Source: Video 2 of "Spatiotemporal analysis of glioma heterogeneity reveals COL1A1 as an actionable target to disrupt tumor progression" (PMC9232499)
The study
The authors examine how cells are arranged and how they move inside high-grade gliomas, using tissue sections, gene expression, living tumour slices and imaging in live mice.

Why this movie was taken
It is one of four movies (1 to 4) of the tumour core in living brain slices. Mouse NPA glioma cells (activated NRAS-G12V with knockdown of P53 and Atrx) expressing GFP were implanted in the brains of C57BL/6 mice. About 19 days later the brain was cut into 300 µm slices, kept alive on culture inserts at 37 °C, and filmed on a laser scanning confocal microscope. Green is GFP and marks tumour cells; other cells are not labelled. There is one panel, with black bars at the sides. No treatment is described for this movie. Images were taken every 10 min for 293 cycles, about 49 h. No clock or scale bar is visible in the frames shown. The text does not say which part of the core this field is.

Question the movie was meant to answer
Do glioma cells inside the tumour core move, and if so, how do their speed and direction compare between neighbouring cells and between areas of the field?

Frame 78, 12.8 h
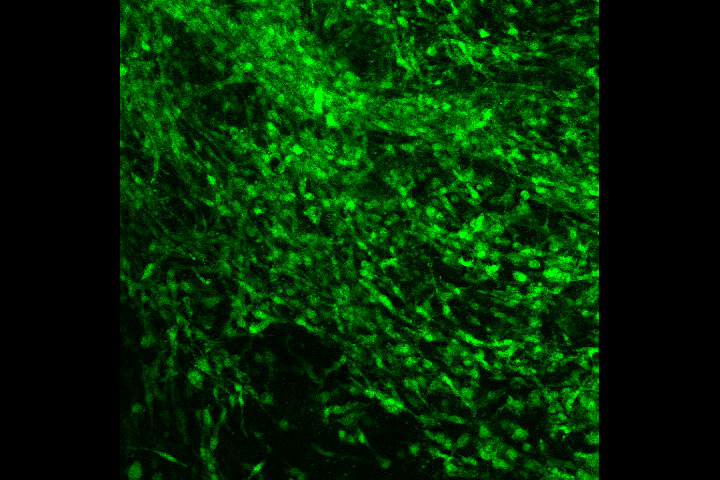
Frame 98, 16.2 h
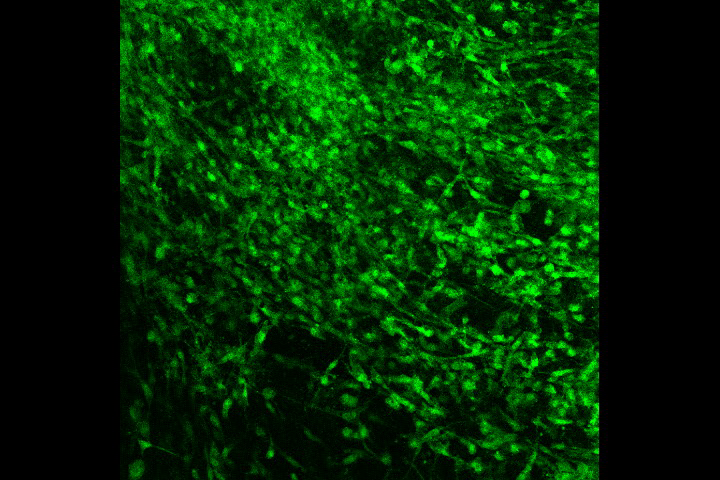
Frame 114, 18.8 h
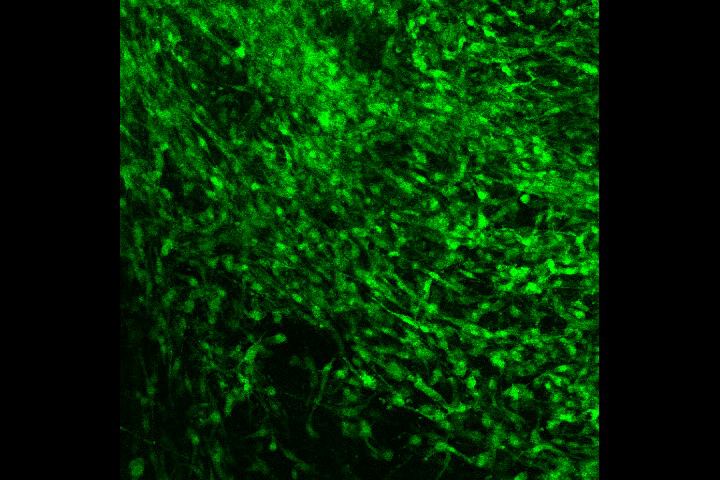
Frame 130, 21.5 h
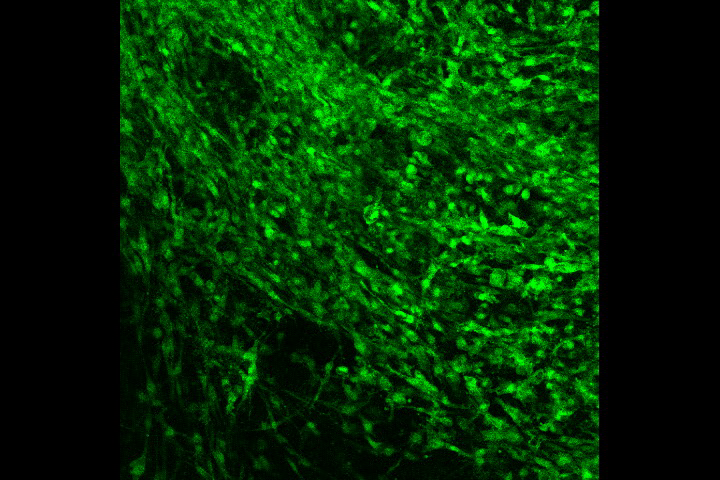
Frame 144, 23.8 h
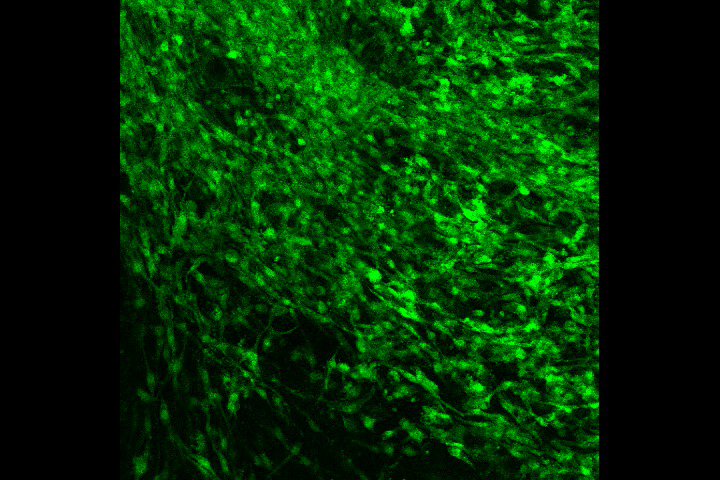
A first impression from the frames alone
A rounded cell seems to stay beside a small, sharp dark pocket while its neighbours travel past. Seen: a bright rounded cell keeps its place within about one diameter from 11.5 to 26 h. In later close-ups (about 26 to 43 h) a bright body is still paired with a sharply bounded oval dark pocket in nearly the same place, and the pocket is gone or masked by about 46 h. That it is the same cell throughout is inference. Such a long-lived pair could be a perivascular tumour cell at a capillary cross-section, a tumour cell held by an unlabelled partner such as a macrophage, or a resting cell in a small niche. Still cells beside fast ones may be a distinct state, not just an unlucky position.

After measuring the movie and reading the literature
One moving tumour cell stops and stays put
In a living slice of mouse brain tumour, one tumour cell (the only clear case in four movies) glides in, becomes round within about half an hour and then stays almost in place for at least 16 hours, probably about 38, without a visible division while neighbours move past; the dark pocket beside it appears only later and its identity is unknown.

The cause of the stop and the identity of the pocket cannot be tested in this movie: only tumour cells are labelled, in one plane. What can be tested is whether one cell really stops and stays. It does, in one clear case.

A spindle-shaped tumour cell enters from the left at roughly 25 um/h, stops at about frame 60 (10 h), and within about 30 min is a bright sphere. For the next 16 h it stays within about 5 px of its median position while kymographs show neighbours sliding past. At frame 62 it made the smallest 6 h excursion of the 40 bright blobs, of 184, that could be followed. A bright peak remains until the last frame, about 38 h in all, but other bodies touch it at about frames 155-167 and 198-215, so identity after frame 155 is likely, not proven.

A corpse or a mitosis is unlikely. The cell stays round for over 10 h without dividing, then enlarges, reshapes and shows a ring-like body.

A new test went against my first reading that the cell is anchored. In the first 18 h the surrounding tissue moves up 18 px and the cell only 5, but later the cell catches up; by frame 278 their net shifts nearly agree, 28 and 25 px. Stillness in the image is seen; attachment is not shown.

The pocket is the weaker half. At the stop the cell lies on the rim of a large irregular gap. A dark area on its left appears only about 12 h later, shrinks to a third, regrows as the sharp oval of frames 196-250, and fades after about 262. It is nearly free of tumour signal and about 40 x 17 um, too big for a normal capillary. An unfilled space, host cells or a dilated vessel all remain. In Movie 5, 10 of 16 comparable pockets were redder with host signal than their rims, only indirect evidence.

Stationary bright cells occur in all four core movies, but not consistently near dark spots. A search for further stop-and-stay events gave seven candidates, of which only this cell was convincing. A general switch or niche is therefore not supported.

The paper reports zone averages and pooled speeds, not single arrests. That most core glioma cells are static, with 23% motile, is published (PMC6375955). What remains is a well-resolved stop and long rest of one cell. Vessel and macrophage labels with z-stacks would be the next step.

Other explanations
Pocket identity: 1) space not yet filled by tumour cells, or tissue passing through the focal plane: about 40%. For: it shrinks, regrows and fades; gaps across the field fill over 49 h. Against: sharp edge and near-zero signal for about 9 h. 2) Unlabelled host cell or group (macrophage, microglia): about 30%. For: the paper stains IBA1+ and CD68+ cells in the streams; in Movie 5, 10 of 16 sharp GFP-dark pockets had over 1.2x the red host signal of their rim, 0 of 16 below 0.8x. Against: another region and movie, 6 of 16 not redder, possible green-red exclusion or bleed-through, no label here. 3) Vessel: about 25%. For: near-fixed dark oval. Against: about 17 x 40 um, too large for a normal capillary cross-section, and its size changes; a dilated or obliquely cut vessel fits.
Cell: 4) dying rounded cell, or a corpse later covered by a live cell: about 15%. For: fast rounding, very bright, specks at frames 59-60. Against: no fragmentation in 38 h, larger and ring-like later. 5) Mitotic rounding: under 5%; round for over 10 h, no division. 6) Different cells in turn: about 10-15%, only after frame 155. 7) Stage drift or frozen frames: excluded; neighbours move relative to it. 8) Cell caught in a slow patch of tissue: does not explain the first 18 h (tissue 18 px, cell 5) but may explain part of the rest.

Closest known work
Nearest: PMC6375955 (opened), live imaging of human glioma cells in mice: 23% of core cells were motile (above 2 um/h), the rest static. Same: static beside moving cells in the core. What is left as new: the moment one moving cell stops and rounds up, and the length of its rest, n = 1. PMC6468969 (opened): glioma cells with vessels on a chip; cells in the perivascular zone mostly round, cells near but not on vessels moved least. Differs: chip, labelled vessels. PMC11095212 (opened by search terms): same group, cells slow as streams form; no passage on single stationary cells turned up. PMC6818150 (opened): glioma in slices with vessel imaging; no match for stop, pause or stationary terms. PMC7556871 (abstract only): migrating neuroblasts alternate moving and stationary phases. PMC7244185 (abstract only): model of cell shape and stream formation.

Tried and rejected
Attachment against tissue flow: proposed in my first version, weakened by the local-shift test. Search for more stop-and-stay events: 7 candidates among 817 tracks of 14 h or more in four core movies, 1 convincing; the search finds the target as its strongest hit (25 px against 14-17), so it works on a visible case, but the linker fails in dense areas and the count is a lower bound. Stationary cells near dark spots: no consistent effect; the target is in the darkest 2% of stationary tracks, but it was chosen for that. Replacement by another cell: none before frame 155, contacts afterwards. Several of the longest automatic tracks in Movies 1, 2 and 4 look unconvincing by eye; two or three in Movie 3 look real. Vessel or macrophage identity: cannot be tested here.

